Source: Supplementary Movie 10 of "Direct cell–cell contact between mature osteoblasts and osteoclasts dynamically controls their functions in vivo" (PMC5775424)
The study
The authors use intravital two-photon microscopy of the skull bone of living, anaesthetised mice to film bone-forming mature osteoblasts and bone-resorbing mature osteoclasts together, and study how the two cell types relate in untreated mice and in mice given intermittent parathyroid hormone (PTH).

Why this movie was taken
It belongs to a series on bone-resorbing activity in control mice and after 1, 3 or 6 weeks of PTH. From the file order this should be the 6-week mouse (40 µg/kg/day, 5 days/week, under the skin); its own description was not available. Female Col2.3-ECFP/TRAP-tdTomato mouse. Cyan: mature osteoblasts (ECFP). Red: mature osteoclasts (tdTomato). Green: pHocas-3, an injected probe that fluoresces in acid and so marks local bone resorption. Blue: bone tissue (second harmonic generation). Single panel, maximum-intensity projection of an image stack; stacks were taken every 5 min. The printed clock runs from 0:00:00 to 4:00:00 (h:min:s). Scale bar 50 µm.

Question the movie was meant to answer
After this PTH treatment, where and how strongly does acid signal appear over 4 h, and how are the osteoclasts and osteoblasts arranged and behaving meanwhile?

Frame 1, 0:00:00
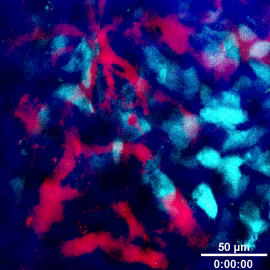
Osteoclasts and osteoblasts share the bone surface of this living mouse's skull. Mature osteoclasts, marked by TRAP-driven tdTomato, are multinucleated cells that normally seal onto bone and pump protons beneath themselves, dissolving mineral and letting acid proteases digest the collagen. Osteoblasts, marked by Col2.3-driven ECFP, refill such sites with new matrix. The pHocas-3 probe binds bone and lights up in acid, so it separates osteoclasts that are resorbing from those merely present. Intermittent PTH acts mainly on osteoblast-lineage cells, favouring formation, but it can also raise RANKL and so support osteoclasts. The film asks which influence shows after a probable six weeks of treatment.

At the start both populations are plentiful and intermingled. Plump osteoblasts, roughly 20–30 µm long, crowd one side of the field in clusters, a shape consistent with active matrix production. Osteoclasts dominate the other side as elongated or branching bodies, some with arms tens of micrometres long. Several osteoclasts abut or overlap osteoblasts, which suggests close contact, although a projection can also superimpose cells at different depths. Acid signal is nearly absent, with only pinpoint specks over a few osteoclasts, so at this moment abundant osteoclasts are not matched by detectable widespread resorption.

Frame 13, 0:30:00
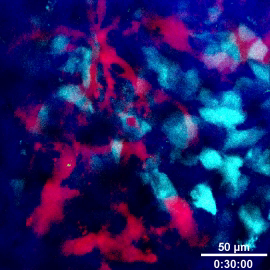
Osteoclasts are reshaping themselves over tens of minutes while osteoblasts hold their places, as expected for motile, actin-rich cells beside a settled matrix-producing layer. The left-hand osteoclast pulls in its upward tip and spreads a thin sheet roughly 6 µm sideways from its upper part, while the broad side arm of its lower part narrows. Near the lower edge, a star-shaped osteoclast's slender arm thickens at its base. A thin strand joins this cell to the lower-right osteoclast from about 0:10, and its body merges in projection with the elongated osteoclast below. These cells are probably extending and withdrawing protrusions without moving their bodies far.

Contacts with osteoblasts shift too. The lower-right osteoclast loses about half its overlap with an elongated osteoblast, leaving a sharper border, while the central osteoclast grows an arm about 6 µm toward that cell's other end from 0:15. Another osteoclast's overlap with a rounded osteoblast narrows to a crescent. Direct contact remains plausible, but the projection cannot prove it.

The pHocas-3 speck over the left-hand osteoclast brightens from about 0:25, reaching about 3 µm. Its persistence there suggests a small acidic focus, perhaps a resorption site or an intracellular acidic compartment. Other osteoclasts remain essentially without acid signal, so motility here is not matched by widespread resorption.

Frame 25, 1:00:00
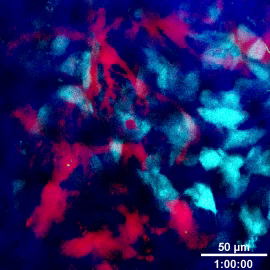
The left-hand osteoclast's acid focus reaches an early peak while osteoclasts keep probing their surroundings. Its pHocas-3 signal is strongest near 0:40, when it resolves into two neighbouring points, then declines by roughly half to 1:00. A small site, at bone or in vesicles, probably gains and loses acid over tens of minutes, although slight focus drift could contribute. A weaker focus flickers over the lower-right osteoclast from about 0:45. Detectable acid stays sparse despite active reshaping.

The osteoclast curved around the rounded osteoblast progressively extends its lower end by roughly 12 µm past that cell's edge, while the central osteoclast's arm thickens at the tip of the elongated osteoblast. Withdrawal occurs elsewhere: the left-hand osteoclast reduces its lower side arm to a thread as its upper part broadens, and the elongated osteoclast near the lower edge thins its right-hand arm and pulls it back by about 10 µm. This local gain and loss probably reflects actin remodelling, perhaps sampling of bone or neighbouring cells, rather than whole-cell migration.

Osteoblasts are not entirely static: one bright cell extends a short point toward the neighbouring osteoblast–osteoclast pair, its body staying put.

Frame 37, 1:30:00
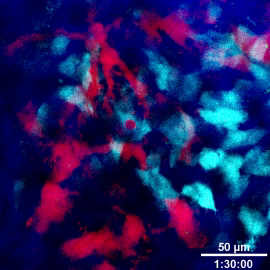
Acid switches between osteoclasts: the lower-right cell's pHocas-3 focus strengthens to a peak around 1:10–1:20 while the left-hand cell's fades, nearly vanishing by 1:25–1:30. The lower-right focus is weaker again by 1:30. Opposite trends over most of the interval favour separate, small, transient acid sites over one field-wide focus shift. Motility continues without expanding acid signal.

The star-shaped osteoclast near the lower edge draws in most of its short spikes, its upper arm shortening by about 7 µm, and becomes compact. The thin strand to the lower-right osteoclast is clear around 1:10–1:15 but breaks up by 1:30. It is probably a cell process bridging them. In other work such bridges can precede fusion, but no merging is visible here. The elongated osteoclast beneath completes withdrawal of its right-hand arm by about 1:10. The large branched osteoclast withdraws its upward tip by about 10 µm into a blunt knob while keeping its long side arm.

The bright osteoblast lengthens its point until it meets, at least in projection, the elongated osteoblast from about 1:15, near that cell's border with the lower-right osteoclast. The central osteoclast's arm holds its position at the elongated osteoblast's other end.

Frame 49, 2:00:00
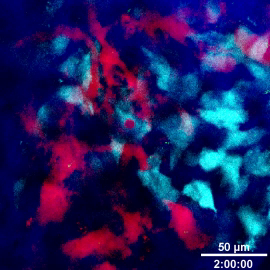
Osteoclasts exchange contacts with osteoblasts, releasing some and making another within minutes. The osteoclast curved around the rounded osteoblast withdraws its lower extension by about 20 µm, mostly after 1:50, leaving a small cap overlapping that cell. The lower-right osteoclast tapers its broad front against the elongated osteoblast to a narrow tip. Meanwhile the large branched osteoclast grows its right limb about 10 µm onto the osteoblast that carries the small round TRAP profile, overlapping its edge from about 1:45. The central osteoclast's arm stays in place, so release is selective. The bright osteoblast's point thins against its neighbour.

Elsewhere, the branched osteoclast re-extends its upward tip as its long side arm thins and shortens, probably redistributing cytoplasm and actin between protrusions. The star-shaped osteoclast sprouts again, with its strand toward its neighbour faint and no fusion visible.

The pHocas-3 focus over the left-hand osteoclast recovers from about 1:40, and the weak lower-right focus flickers back, so their fading was not lasting; fluctuating acid or focal drift could explain it. A row of acid specks also appears from about 1:35 among osteoblasts, in a gap without obvious TRAP signal. It could lie on thin or unlabelled cells, so it cannot be credited to these osteoclasts.

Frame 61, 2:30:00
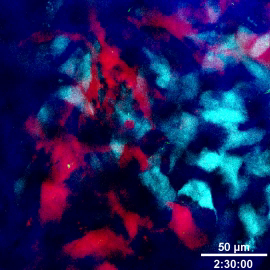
Osteoclasts continue to rebuild their edges, and one contact with an osteoblast is now gone. The small osteoclast cap over the rounded osteoblast fades within the first ten to fifteen minutes, completing the release that began before 2:00; movement out of the imaged depth could look similar. The branched osteoclast's limb overlaps the edge of the profile-bearing osteoblast most widely around 2:10–2:15, then nearly loses it by 2:30. Release remains selective, because the central osteoclast keeps its arm at the elongated osteoblast and the lower-right osteoclast still touches that cell with a small tip.

The star-shaped osteoclast lengthens an arm by roughly 12 µm while its body slims, probably by shifting cytoplasm into the protrusion. The broad junction it shared with the elongated osteoclast beneath thins to a narrow neck, so the two look like separable cells, or parts of one cell drawing apart. Its thin bridge to the lower-right neighbour reappears without fusion.

The bright osteoblast also reshapes in place, arching around a hollow underside and drawing out a fine tail. This probably reflects cortical remodelling or crowding, not migration.

The pHocas-3 focus over the left-hand osteoclast persists and brightens by 2:30, favouring a lasting, fluctuating acidic site, yet acid still does not spread.

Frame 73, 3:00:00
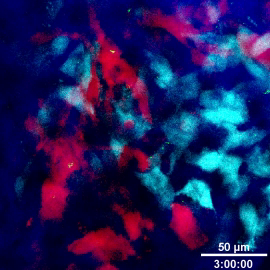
A second osteoclast now shows a clear acid focus: the large branched cell gains a pHocas-3 spot about 4 µm wide on its upper body, rising from a faint speck mainly after 2:50, with weaker specks near the inner edge of its right limb. It probably marks new local acidification, at bone or in vesicles, though a focal shift could expose an existing site. At the same time this cell is filling in the spaces between its arms, and its limb, which had again overlapped the profile-bearing osteoblast from about 2:35, is drawing off it by 3:00. The left-hand osteoclast keeps its focus, now broken into several points. The row of specks among osteoblasts persists away from obvious osteoclast bodies, so not every speck can be assigned to resorption. Acid remains punctate.

The star-shaped osteoclast withdraws most of the arm it had just extended and thickens, consistent with cytoplasm flowing back. It separates briefly from the osteoclast beneath around 2:40, and its other bridge disappears without fusion. The lower-right osteoclast blunts its tip, nearly losing the elongated osteoblast, while the bright osteoblast's point keeps reaching that cell. The rounded osteoblast has drawn out a slim tail, which touches the elongated osteoblast by about 3:00.

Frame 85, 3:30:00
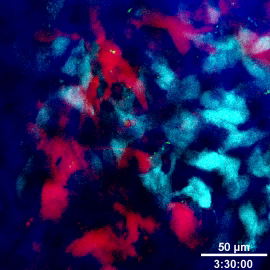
Osteoclasts are still redistributing their protrusions, and acid now appears in another TRAP-positive structure. The small rounded osteoclast profile overlying an osteoblast, about 7 µm across and perhaps the tip of a deeper cell, gains a pHocas-3 speck from about 3:20. The large branched osteoclast's focus peaks near 3:10 and persists, supporting a lasting site, while the left-hand cell's focus weakens sharply from 3:10. This fits small acid sites, or acidic vesicles, that vary independently; none spreads.

The branched osteoclast withdraws its right limb by roughly 10 µm and clears the osteoblast it had touched by about 3:05, becoming a compact body. Its inner limb first sharpens into a club, then shortens and bends toward the neighbouring osteoclast, without visible fusion. The left-hand osteoclast opens a dark gap from about 3:15, possibly a vacuole or a hole in its thin cytoplasm. The upper-right osteoclast sends an arm down by 3:10, then gathers it into a blunt lobe and loses much of its overlap with adjacent osteoblasts.

The bright osteoblast's fine tail fades while its point thickens toward the elongated osteoblast. The rounded osteoblast's tail stays joined, in projection, to that same cell, so osteoblasts connect slowly while their bodies hold their places.

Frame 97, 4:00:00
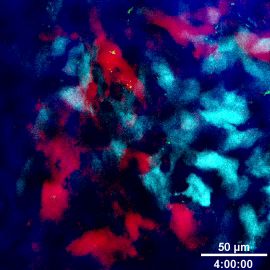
Osteoclast acid sites continue to change independently. The large branched cell keeps its upper pHocas-3 focus, while the weak specks along the inner edge of its right limb gather into a second clear focus, mainly from 3:40 onward, with a smaller point between them. The left-hand osteoclast loses its earlier focus by about 3:45 and is left with a faint, flickering one in its rounded lower part, slightly stronger by 4:00. The small profile over the osteoblast dims and becomes mottled, though specks remain around it; withdrawal or a depth shift could explain this.

The upper-right osteoclast draws in its downward lobe by several micrometres, then shows a broader patch over the neighbouring osteoblasts, so their apparent contact partly returns. The bright osteoblast's point thins, while its body and most other osteoblasts stay put.

Over four hours, osteoclasts remodel repeatedly, but acid remains punctate. It covers about 0.2% of osteoclast area on average here, against about 3% in the companion untreated and 1-week fields and 0.7% in the 3-week field. That fits a formation-favouring state late in PTH treatment, but each condition is one field, and display settings and depth may differ.

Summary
Osteoclasts and osteoblasts share this bone surface but behave differently. Osteoclasts normally resorb bone by sealing onto it and secreting acid and proteases; osteoblasts deposit new matrix. From 0:00 to 4:00, osteoclasts repeatedly extend and withdraw protrusions, probably through actin remodelling, while most osteoblast bodies stay put and only their processes change. Contacts, as far as a projection can show them, differ in lifetime: one osteoclast lengthens an arm past a rounded osteoblast by 1:00, withdraws it by 2:00 and loses the overlap by 2:15; the large branched osteoclast touches another osteoblast on and off from 1:45 to 3:00; the central osteoclast stays beside an elongated osteoblast. A thin bridge between two osteoclasts comes and goes (about 0:10–2:30) without visible fusion.

pHocas-3 reports only small acid sites. The left-hand osteoclast carries a focus that peaks near 0:40, almost vanishes by 1:30, returns by 1:50, weakens from 3:10 and is gone by 3:45. The lower-right osteoclast has a weaker one, strongest at 1:10–1:20. The large branched osteoclast gains a clear focus by 3:00 and a second from 3:40, as its arms shorten and its body becomes compact.

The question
Acid appears as micrometre-scale foci, mainly over the left-hand osteoclast and, from 3:00, the large branched one. It never spreads beneath whole cells, and most osteoclasts lack a strong focus, although sites become more numerous late. Osteoblasts form a dense, mostly stationary group beside and among the osteoclasts, whose edges make both brief and lasting apparent contacts.

The companion movies sharpen this. Acid covers about 0.2% of osteoclast area here, against 3.2% untreated, 3.5% after 1 week and 0.7% after 3 weeks, while osteoblasts fill about 20% of the field against 2.5%, 5% and 13.5%. Related work reports that osteoclasts touching osteoblasts are non-resorptive and that intermittent PTH mixes the two populations (PMC6443987). Low acid amid many osteoblasts fits that. One field per condition, with possibly different depth and display settings, cannot prove it, and projection leaves contact uncertain. Contact alone may not be enough: osteoclasts near the lower edge lack obvious osteoblast overlap yet also show almost no acid.

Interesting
First, the branched osteoclast loses its open network of arms and compacts, mainly between 2:30 and 3:30, while its limb leaves an osteoblast at about 3:00–3:05 and its first strong acid focus rises at 2:55–3:05. It may be switching from a moving, non-resorbing to a resorbing state, two states described for osteoclasts (PMC6443987), perhaps on release from contact. The coincidence is clear, but the link is uncertain: it is one cell, and it still overlaps other osteoblasts. Contact, shape and pHocas-3 could be tracked in three dimensions across many cells, with an actin reporter for sealing zones.

Second, a round TRAP-tdTomato profile sits within an osteoblast's outline for over three hours, then dims and becomes mottled as acid specks appear from 3:20. It could be an osteoclast process tip, a shed fragment or engulfed material. Its persistence is clear, its identity unknown; depth-resolved stacks or correlative electron microscopy could decide.

Third, several acid specks lie outside obvious osteoclasts, including a row among osteoblasts that persists from about 1:35 and strengthens late, and for most of the film they outnumber those over osteoclasts. They could mark unlabelled phagocytes, thin osteoclast processes or background; similar streaks outside osteoclasts appear in the companion movies. I am fairly sure of their position, not their source; a macrophage reporter, a non-pH-sensitive probe and proton-pump inhibition would separate these.

